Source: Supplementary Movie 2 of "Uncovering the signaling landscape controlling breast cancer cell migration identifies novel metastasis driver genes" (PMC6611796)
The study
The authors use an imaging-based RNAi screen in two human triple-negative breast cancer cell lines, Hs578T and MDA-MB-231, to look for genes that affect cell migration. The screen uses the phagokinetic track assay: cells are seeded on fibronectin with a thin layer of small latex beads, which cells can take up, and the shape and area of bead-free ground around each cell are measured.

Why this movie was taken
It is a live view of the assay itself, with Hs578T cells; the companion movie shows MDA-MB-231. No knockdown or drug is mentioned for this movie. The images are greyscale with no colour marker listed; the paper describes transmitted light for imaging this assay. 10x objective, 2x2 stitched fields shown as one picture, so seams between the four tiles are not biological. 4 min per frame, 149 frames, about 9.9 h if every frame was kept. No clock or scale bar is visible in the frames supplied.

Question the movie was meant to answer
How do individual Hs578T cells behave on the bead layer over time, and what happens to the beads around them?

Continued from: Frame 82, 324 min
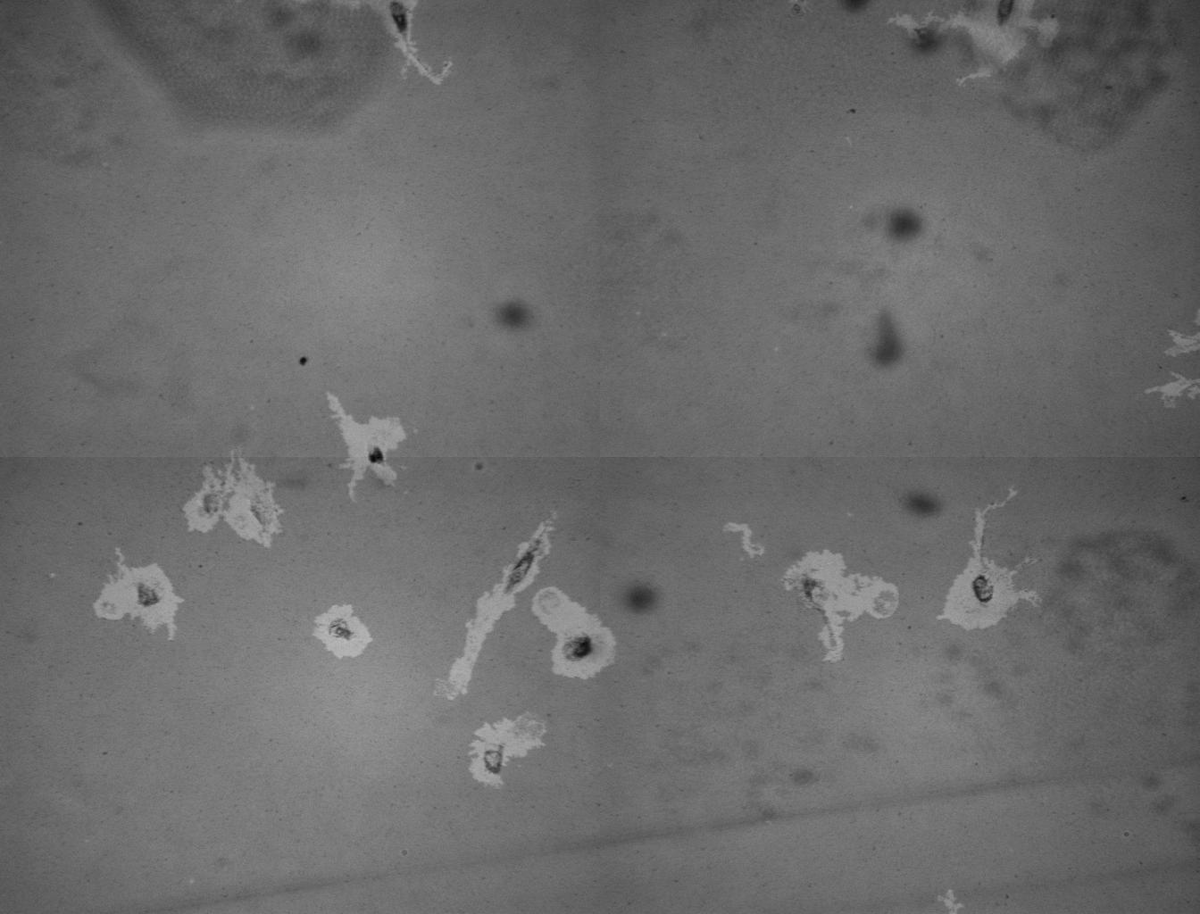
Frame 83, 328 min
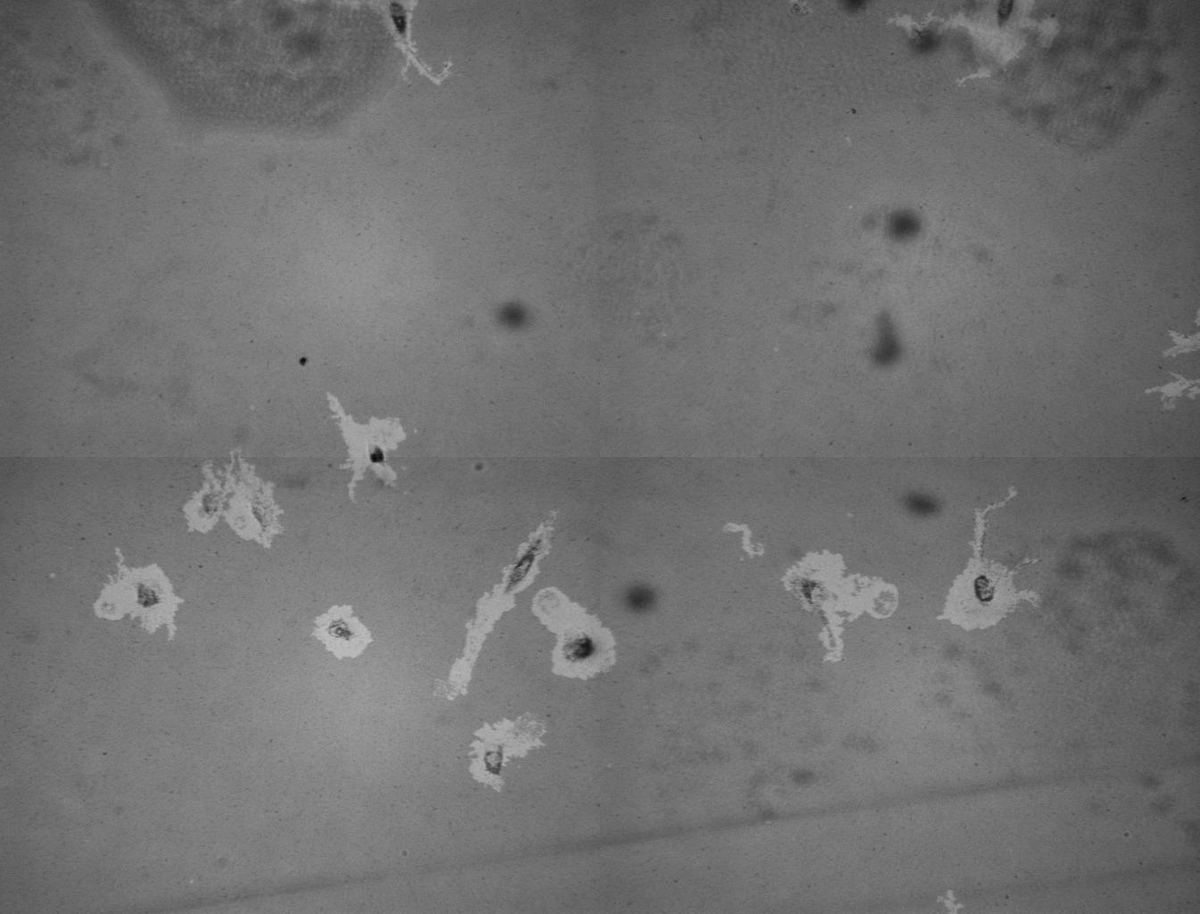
The Hs578T cells show almost no net movement over these four minutes, as expected when the body advances much more slowly than its margin. The armed cell stays contracted near its junction, compact, very dark and perhaps slightly rounder, and it has not pushed back into any arm. The contraction has therefore outlasted a single frame. Sustained actomyosin tension after adhesion release would explain this, and so would early mitotic rounding. Rounding for division usually lasts tens of minutes, so this interval cannot separate the two, and no daughter cells are visible.

The ground around this cell keeps its outline while the body is withdrawn, further evidence that the arms are a record of past probing rather than living protrusions. The left member of the right-hand couple is the most active: its new broad front finishes stripping a strip of speckled ground at its edge while the dark strand stays in its lower arm. The slow-spreading member of the pair shows a short stub at its upper margin. The elongated cell and the round-collared cell essentially hold their state.

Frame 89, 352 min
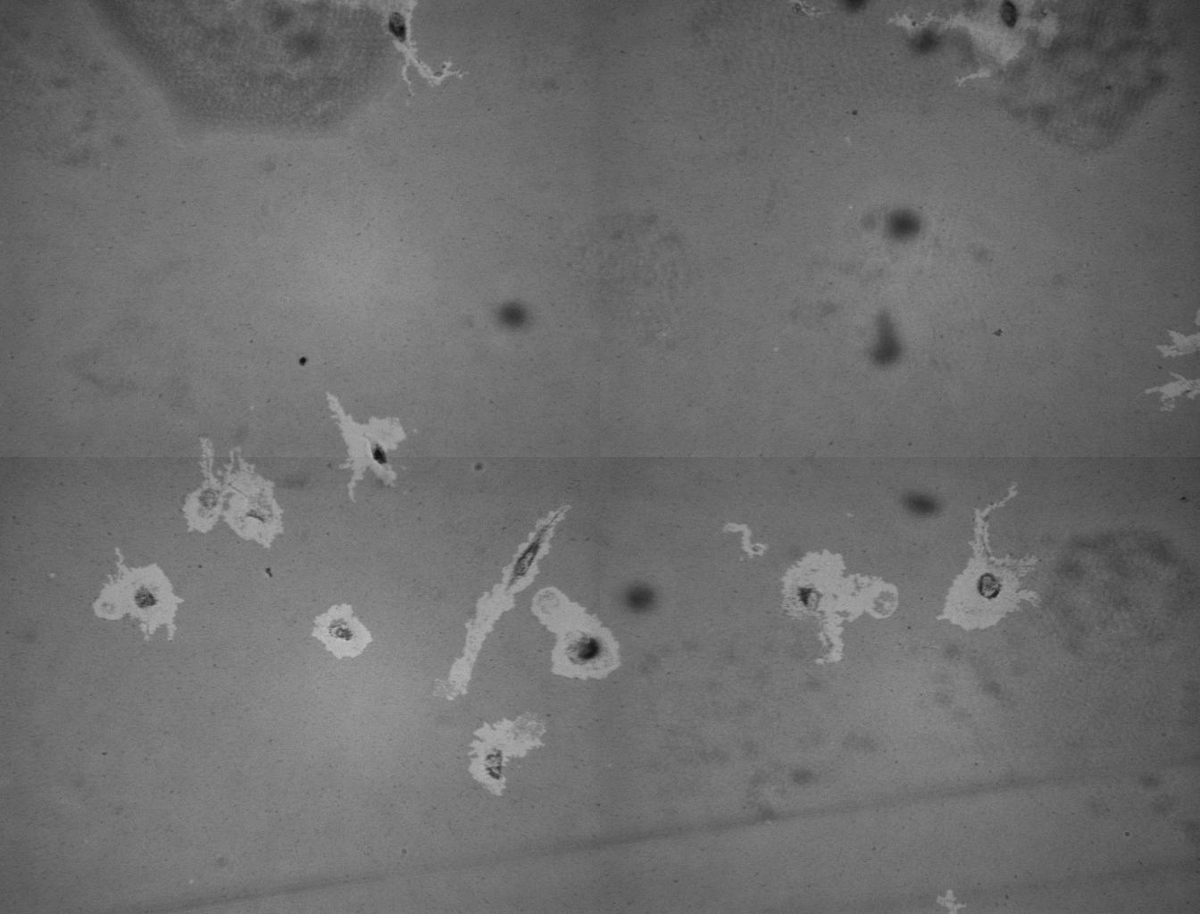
The slow-spreading member of the pair turns its stub into a narrow branch, which lengthens steadily and is plain by 352 min. Its body, already shifted toward that side of its ring, stays at the branch's base, so this is again local, probably actin-driven probing before displacement, and it supports a living, late-spreading cell there.

The left member of the right-hand couple strips one of the largest areas in the field: its broad, speckled front swings toward the lower arm, and the dark strand in that arm thins and loses its clear link to the body. A lamella that turns while an old process lets go would explain this. The rightmost collared cell clears about as much along its side branch, and its body edges that way by about half a rounded-cell width while the long branch stops growing.

The armed cell stays dark and contracted but lengthens slightly along its lower arm instead of becoming rounder. That weakens the case for mitotic rounding and favours contraction followed by tentative re-extension, though the change is small. The elongated cell remains the most persistent, pushing its spike farther and bringing its body along the same axis. The round-collared cell remains unpolarised.

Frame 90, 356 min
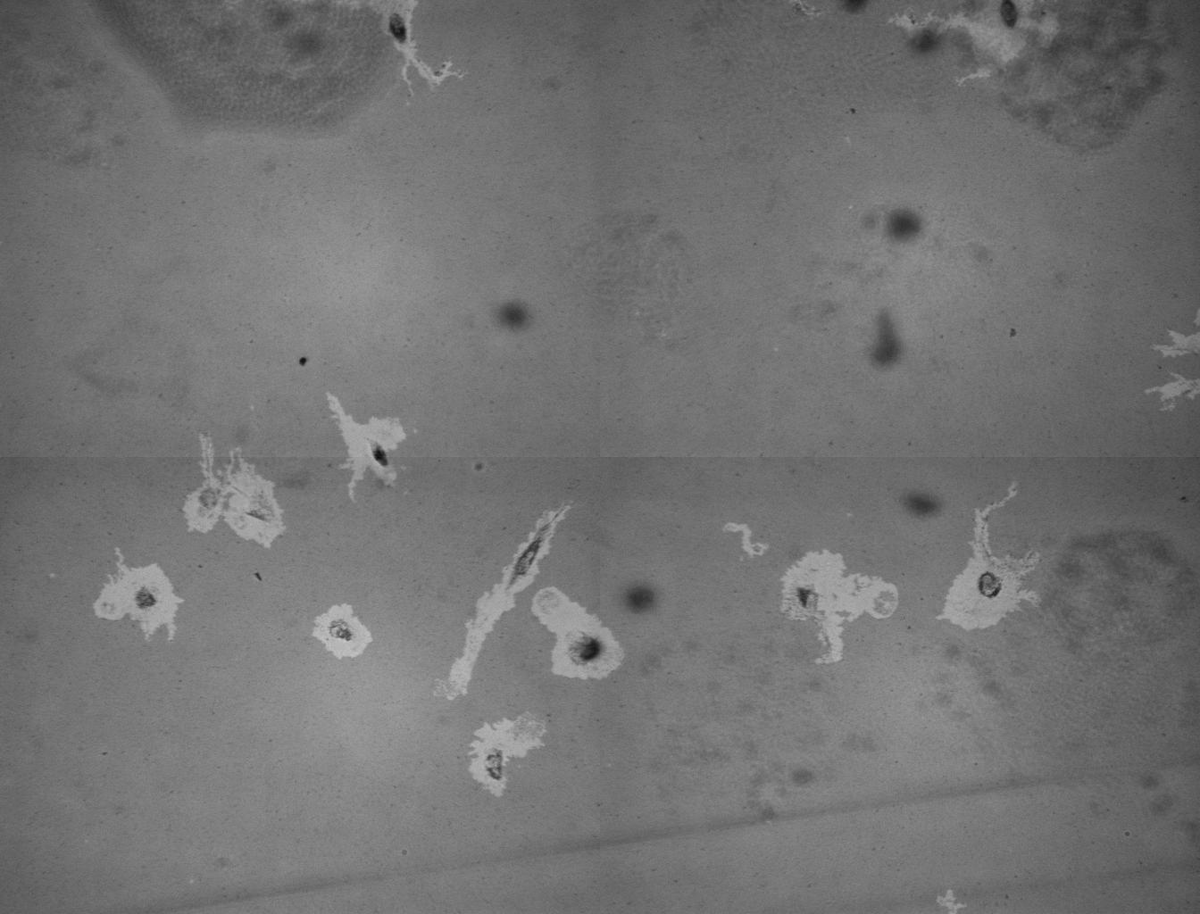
The Hs578T cells mostly hold their bodies in place over these four minutes, with slight advances at margins that were already active. The left member of the right-hand couple changes most: its speckled front strips a little more ground beside the lower arm, probably a broad lamella still sweeping round, while its dark body changes outline slightly through contraction or rearranged bead cargo. The slow-spreading member of the pair extends its narrow branch a little farther into the beads while its body stays at the branch's base. The elongated cell's leading tip also creeps ahead, and its broad-fronted neighbour nudges its smooth margin outward. These last steps are close to frame-to-frame variation, but they continue the directions seen earlier, as expected if actin growth persists at established fronts.

The armed cell remains dark and narrow, perhaps slightly farther along its lower arm. It has not rounded further, so tentative re-extension still fits better than mitosis.

The rightmost collared cell clears a little more along its side branch with no measurable step of its body. The round-collared cell stays unpolarised.

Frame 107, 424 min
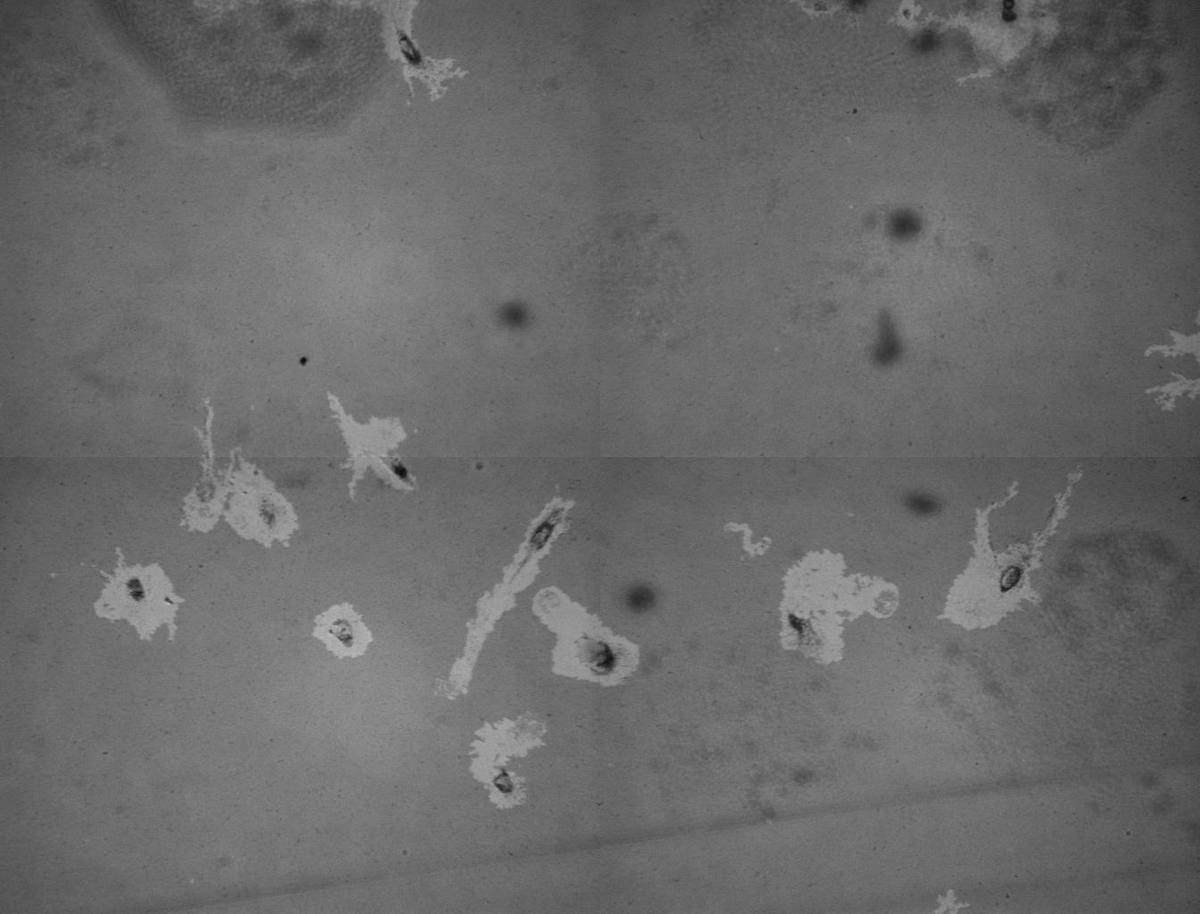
One Hs578T cell enters division while others let their bodies follow the probes that win. The upper-right edge cell draws in from an oval to an almost perfect disc by 376 min, stays round until 412 min, elongates at 416 min and pinches into two lobes by 420 min, still joined at 424 min. This is the order expected in mitosis, when adherent cells loosen from the substrate and round up on a rigid actomyosin cortex, then elongate and divide [PMC3763371]. There is no DNA marker and the frame edge cuts the far lobe, so the inner stages are inferred.

The rightmost collared cell settles its contest: its side branch grows long between 376 and 392 min and its body moves steadily toward it, while the older long branch stays bare but idle. Probably actin growth and adhesion became stronger there and contraction pulled the body in. The upper-left edge cell likewise moves into its branched area and clears the ground between the branches, as if lamella follows thin probes.

The armed cell crawls out along its lower arm and extends it, so its rounding was contraction before redirection, not mitosis. The left member of the right-hand couple keeps sweeping, and the new ground absorbs its lower arm. The elongated cell's body nears its tip. The round-collared cell stays put.

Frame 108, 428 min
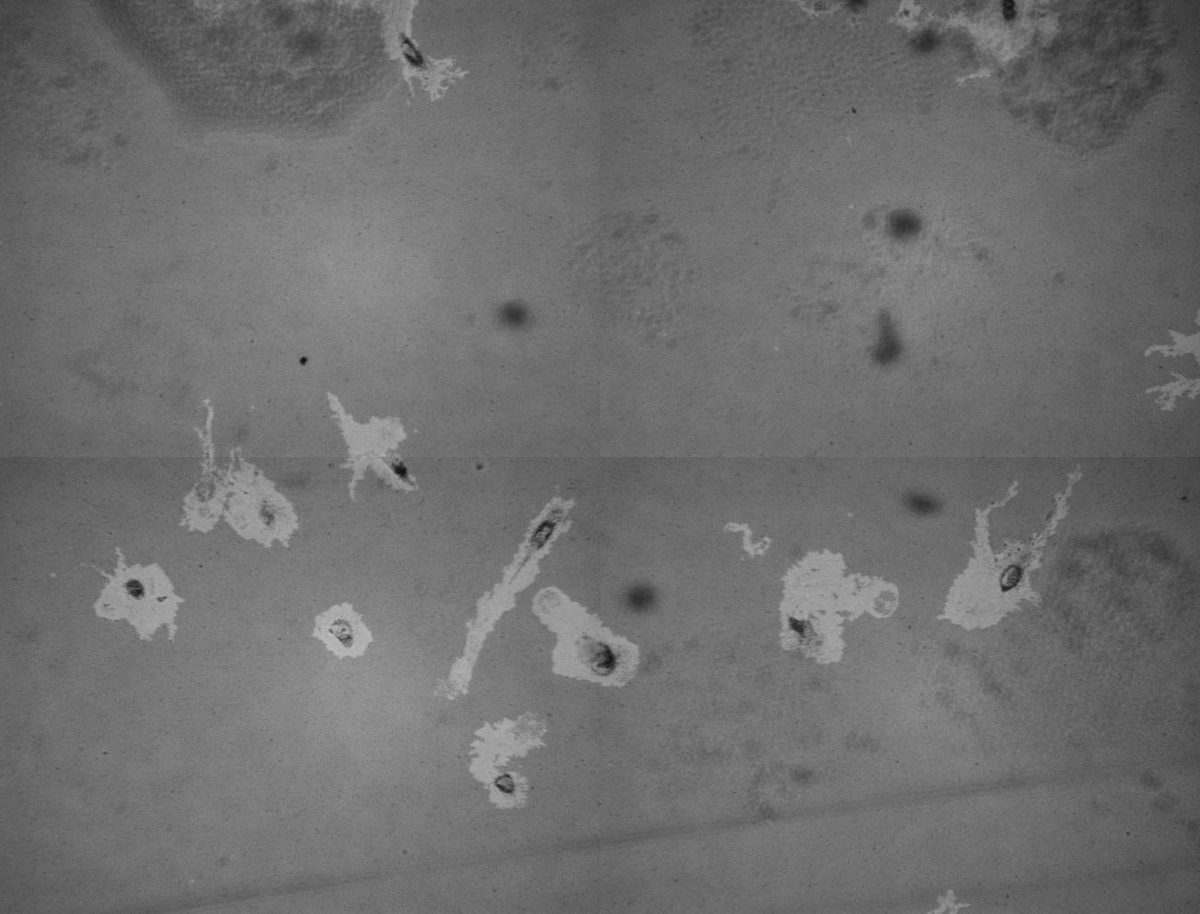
The dividing Hs578T cell at the upper-right edge goes from two clear lobes to a smoother joined bar. This fits late cytokinesis, with the daughters still connected and their cortex relaxing after the furrow has pinched in; the frame edge still hides part of the outer daughter.

The other cells mostly hold position over these four minutes. Their changes lie in body shape rather than in cleared ground, as expected when contraction and internal rearrangement outpace net travel. The left member of the right-hand couple gathers its dark material into a more compact wedge without clearly enlarging its clearing, and the leftmost cell's body looks slightly rounder inside an unchanged outline. Cortical actomyosin tension, or bead cargo shifting with the cell body, could explain both, but the whole field also brightens slightly, so these small differences are weak evidence.

The broad-fronted cell and the elongated cell keep their fronts in place, so neither shows a measurable advance. The rightmost collared cell stays at the base of its branches, and the round-collared cell remains unpolarised.

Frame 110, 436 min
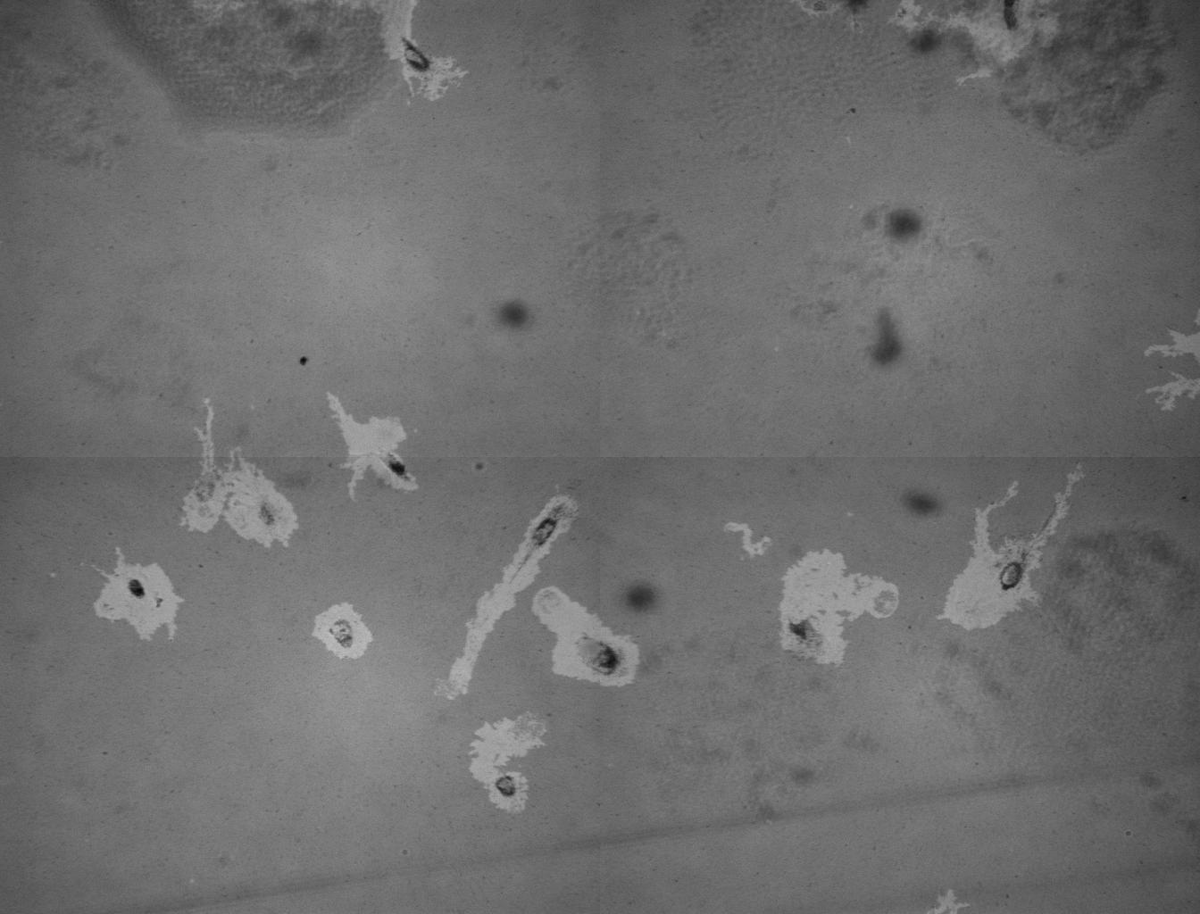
The daughters of the dividing Hs578T cell draw apart: the joined bar at the upper-right edge grows longer and slimmer, its inner end moving over ground the mother had already cleared. Daughters that begin to crawl in opposite directions while a thin bridge still joins them would look like this.

The other cells make small advances, mostly at fronts that were already active. The elongated cell's narrow tip becomes blunter and wider as it clears a little more ground, and its body creeps after it. This suggests lamella filling in around the probe, so the earlier pause at this front was brief. The lowest cell of the central group also pushes its lower margin into the beads, and the upper-left edge cell slides farther into its branched clearing without enlarging it much.

The armed cell shifts slightly back from its lower-arm tip, perhaps another partial contraction, though the step is small. In the left member of the right-hand couple, the compact dark wedge loosens again within the same clearing, so that gathering was temporary. The round-collared cell remains unpolarised.

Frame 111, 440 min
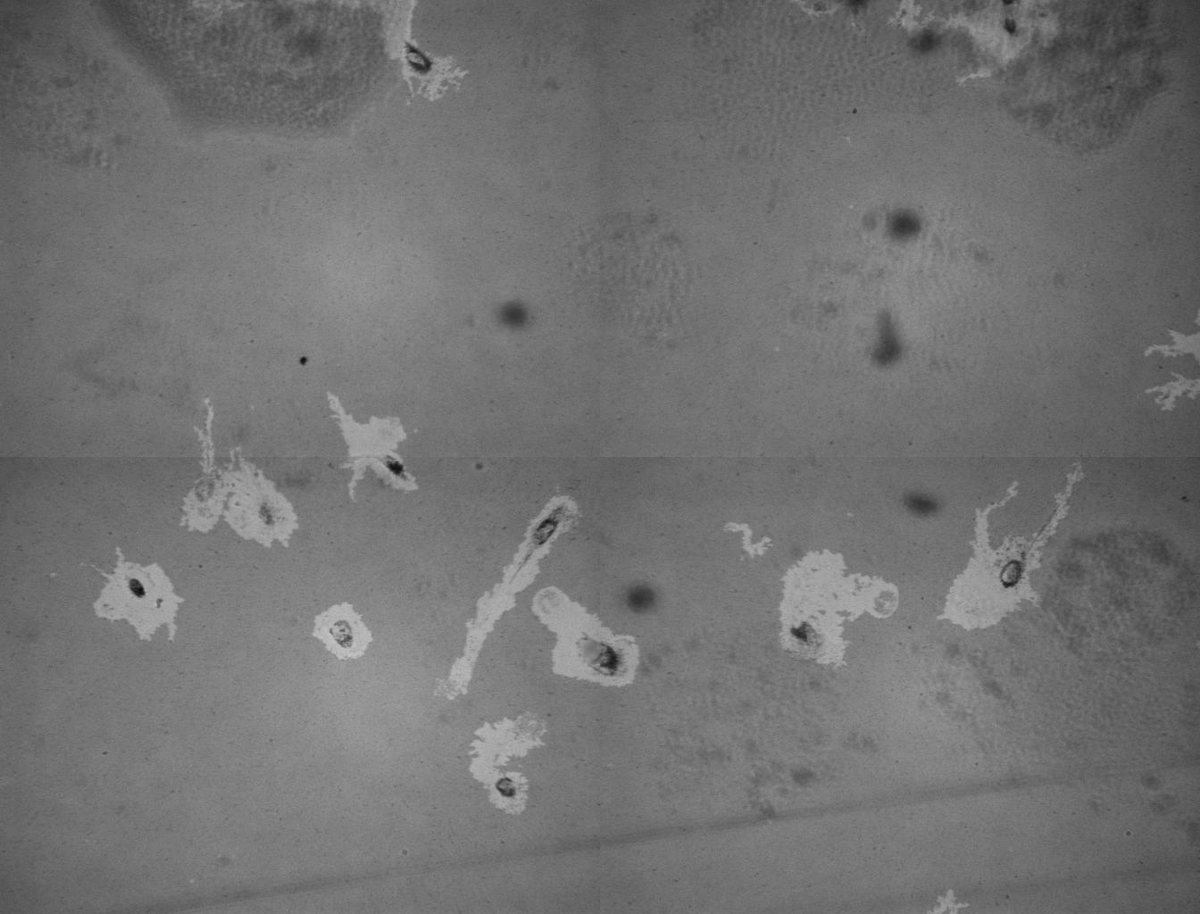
The upper-right edge cell is now two: the bar that joined its daughters at 436 min is interrupted, and a small dark body lies inside already cleared ground with its sister at the frame edge. The inner daughter covers about half the area of the rounded mother, as expected if the furrow split the cell evenly. With the rounding, elongation and pinching before it, this makes division by far the best reading; a thin bridge could still join the two unseen.

The rest of the Hs578T cells make almost no net progress over these four minutes. The armed cell edges back slightly again from its lower-arm tip, weakly consistent with continued partial contraction. The upper-left edge cell and the lowest central cell creep in their existing directions, barely beyond frame-to-frame variation. The left member of the right-hand couple and the broad-fronted cell keep their margins, and the round-collared cell remains unpolarised.

